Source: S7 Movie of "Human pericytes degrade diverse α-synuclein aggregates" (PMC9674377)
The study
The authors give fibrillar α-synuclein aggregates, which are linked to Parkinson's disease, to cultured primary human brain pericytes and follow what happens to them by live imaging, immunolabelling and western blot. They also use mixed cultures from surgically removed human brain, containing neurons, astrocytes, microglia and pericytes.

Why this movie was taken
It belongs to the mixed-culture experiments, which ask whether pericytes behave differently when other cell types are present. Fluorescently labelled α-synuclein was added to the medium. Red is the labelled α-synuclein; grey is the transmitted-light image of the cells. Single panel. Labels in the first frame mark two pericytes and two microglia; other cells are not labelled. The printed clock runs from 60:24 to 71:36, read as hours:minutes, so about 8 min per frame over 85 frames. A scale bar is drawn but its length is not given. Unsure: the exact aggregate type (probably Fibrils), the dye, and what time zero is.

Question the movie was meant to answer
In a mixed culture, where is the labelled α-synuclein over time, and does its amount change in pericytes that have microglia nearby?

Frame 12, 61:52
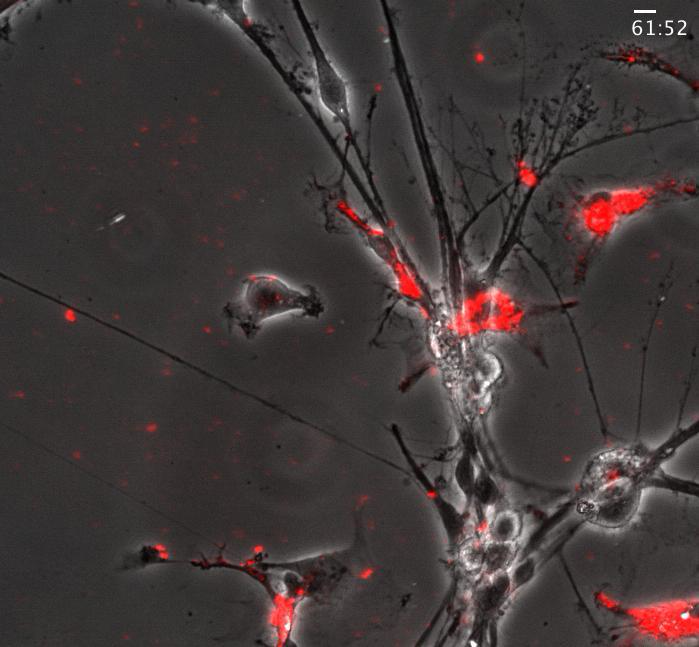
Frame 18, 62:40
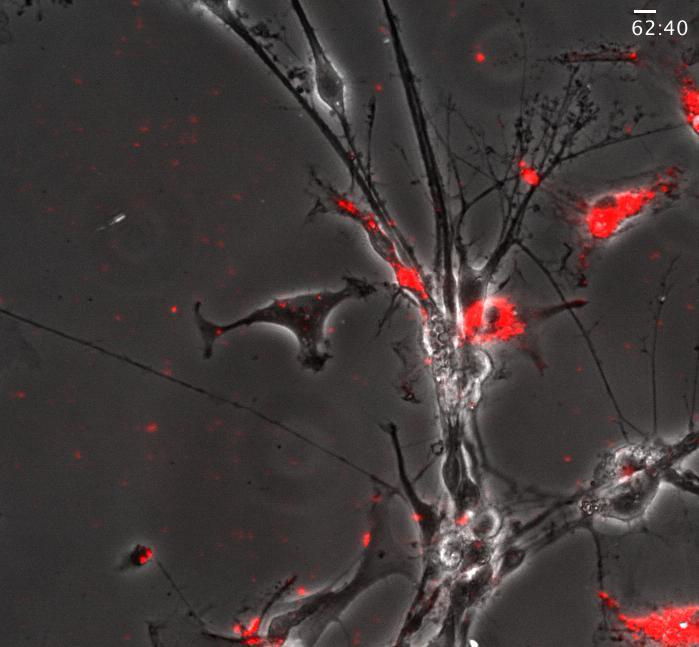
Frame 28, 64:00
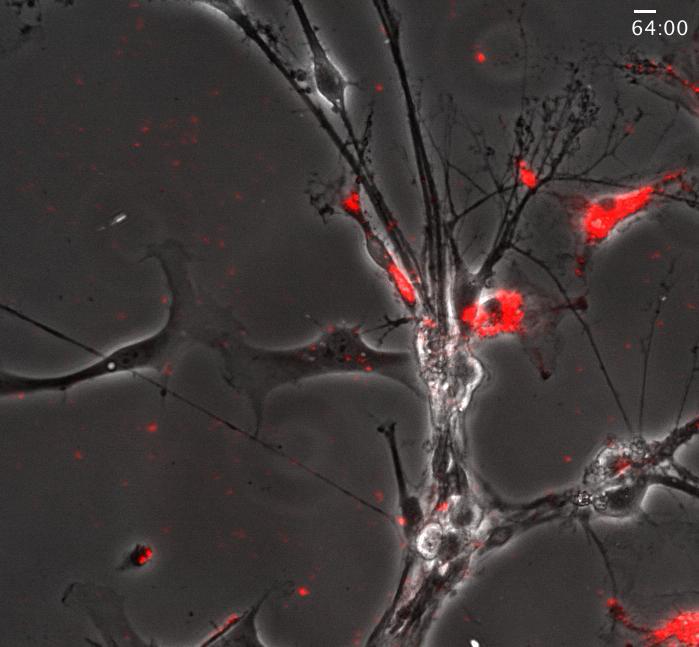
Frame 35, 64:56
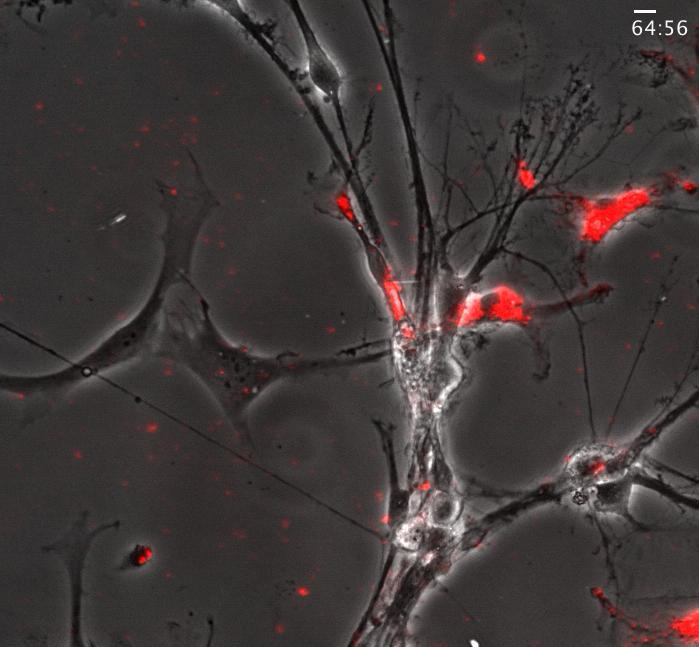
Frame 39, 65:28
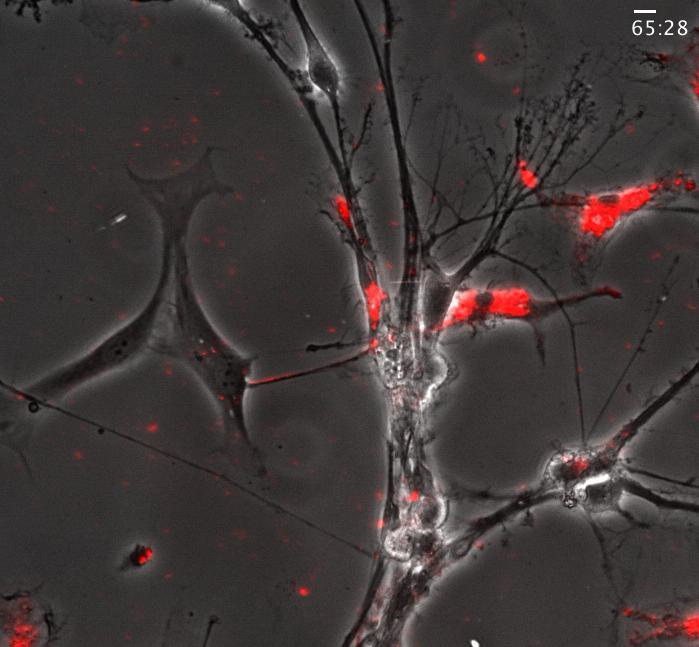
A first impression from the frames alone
Clumps from one junction have opposite fates: a loaded phagocyte takes one from the pericyte's edge, while those on the stranded fragment survive repeated contact for over ten hours. Seen: after the process parts at about 61:04, a loaded, probably microglial cell holds the pericyte-edge clump and draws it onto its body by about 62:40. The same cell touches the fragment and lets go. A second, granular loaded cell stays beside the fragment from about 66:08 to 69:52, yet the fragment keeps its clumps to 71:36. Inference: the substrate that carries the aggregate, or how firmly it is held, may decide collection more than the aggregate itself. The fragment may lack eat-me signals, or may still be a living cytoplast. The visiting cells may also differ in how full they are.

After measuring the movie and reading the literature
One protein clump splits; halves meet different fates
In one event, a clump of labelled Parkinson's protein at a cell junction split in two: a protein-filled scavenger-like cell drew one half onto its body, while the other half, on a scrap of cell stuck to the dish, kept its label for over ten hours despite repeated touching by such cells; the cause is untested.

The cause is open: adhesion was not measured, and the event is one fragment and one edge. What is seen is solid.

A bright alpha-synuclein clump with dark granules sits where a thick process meets the lower pericyte. At 61:04 the process gives way and the clump divides: 26,900-33,100 red units before, 16,861 on a stranded remnant plus 11,999 on the pericyte edge after.

The edge share lies against a faintly red process, continuous with a loaded cell, by 61:52. As the pericyte crawls right, the clump goes the other way with the loaded cell and merges into its red body by 62:40-62:56. So the collecting process is very unlikely to be the pericyte's. Internalisation is not resolved.

The same process reaches the remnant and withdraws. The remnant rounds up and shifts about 30 px towards its own tail, away from the collector. A second granular loaded cell stays beside it from 66:08 and touches it at 69:20-69:44. Label is 17,246 before, 17,315 during and 18,067 after, with little saturation.

Controls are mixed. A bare clump overlapped by the first loaded cell was left behind unchanged for over six hours, and is still nearby at the end. But a dim free punctum vanished after the second loaded cell covered it, and a bare clump in S6 left its place when a loaded cell ran over it. So 1 of 3 overlapped bare deposits stayed. Lying on the dish does not by itself protect a deposit. The second cell also seems able to clear some label, which weakens, without excluding, the idea that it was full. What remains is that this fragment was held firmly, was different in some other way, or was simply spared. I put firm attachment at about 45%.

The paper's Fig 6A is the same field earlier. At 60:00 the clump already appears as a red-dark-red body beside the process, and at 48:00 a dark body with a red rim lies near the same place, held by a loaded cell. Part of the remnant may be older debris; the figure is too coarse to tell.

The paper does not report the event in the passages read, and the supplementary script does not cover it. Contact-dependent removal of alpha-synuclein by human microglia is known for neurons, and target mechanics steer macrophage nibbling. The addition is one measured case with a pericyte donor and a spared sister share; it did not repeat in S6.

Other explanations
1. Chance or timing: one event each way, about 20%. The 1 of 3 versus 2 of 3 split among bare deposits shows outcomes vary.
2. A property of the fragment other than adhesion (living cytoplast, no eat-me signal), about 15%. For: it rounds up and stays compact; the second cell removed a free punctum nearby in the same period but not the fragment's clumps. Against: one bare clump without visible cell material was also ignored. No viability or annexin marker.
3. The visitors differ or are full, about 12%. For: the long-staying cell is a different, vacuolated one. Against: the first cell visited both and took one; the second cleared a free punctum, though that was dim (about 24 versus 190 peak) and a pericyte sheet passes there at about frames 74-78.
4. Older debris, compatible with any of these, about 40% that it contributes: Fig 6A at 60:00 already shows a red-dark-red body beside the process; at 48:00 a dark body with red rim, held by a loaded branched cell, lies near the same place by hand registration, at least 10 px uncertain. Identity over 12 h is unproven.
5. Imaging artefact, under 5%.

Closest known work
Nearest opened: PMC7619603 (keyword passages): human iPSC microglia remove alpha-synuclein aggregates from living neurons by contact-dependent trogocytosis, independent of phosphatidylserine and TREM2. Same: contact, aggregate taken with cell material. Left as new: one apparent case from a pericyte edge, with the sister share left on a stranded fragment.
PMC12716991 (keyword passages): target cortical tension sets nibbling versus whole engulfment by macrophages. Differs: opsonised targets, no alpha-synuclein.
PMC12808593 (keyword passages): live imaging of fibril-loaded microglia with neurons; vacuolated cells suggested to be exhausted. No fragment test.
PMC5674152 (keyword passages): integrin-anchored migrasomes left on retraction fibres. No phagocyte contact in the passages read.
PMC8527836, PMC8173980 (search openings only): sharing between microglia; astrocyte-microglia crosstalk in degradation.

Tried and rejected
My first draft said that ignoring fixed clumps is common; the follow-up went against it: 1 of 3 bare deposits overlapped by a loaded body stayed, 2 of 3 did not. The S6 clump stayed at 139-178 from about frame 91 to 163 beside loaded cells, but not overlapped, and left its place when overlapped.
Also against: near the second cell two faint puncta also fell, (168,574) 22 to 3 and (150,569) 15 to 6, without bright-body overlap, while most others far from it did not change.
Speck template drift match failed. Edge-clump tracker failed after frame 6. Census of 138 puncta: of 123 never covered, 78 kept over half their signal, so uncovered loss is also frequent and the 15 covered ones, several of them cell parts, give no rate. Of S6 static spots most were parts of loaded cells; four isolated deposits were displaced or lifted as unloaded crawling cells passed. S1-S5 not opened: pericytes alone, no microglia for a contact test.

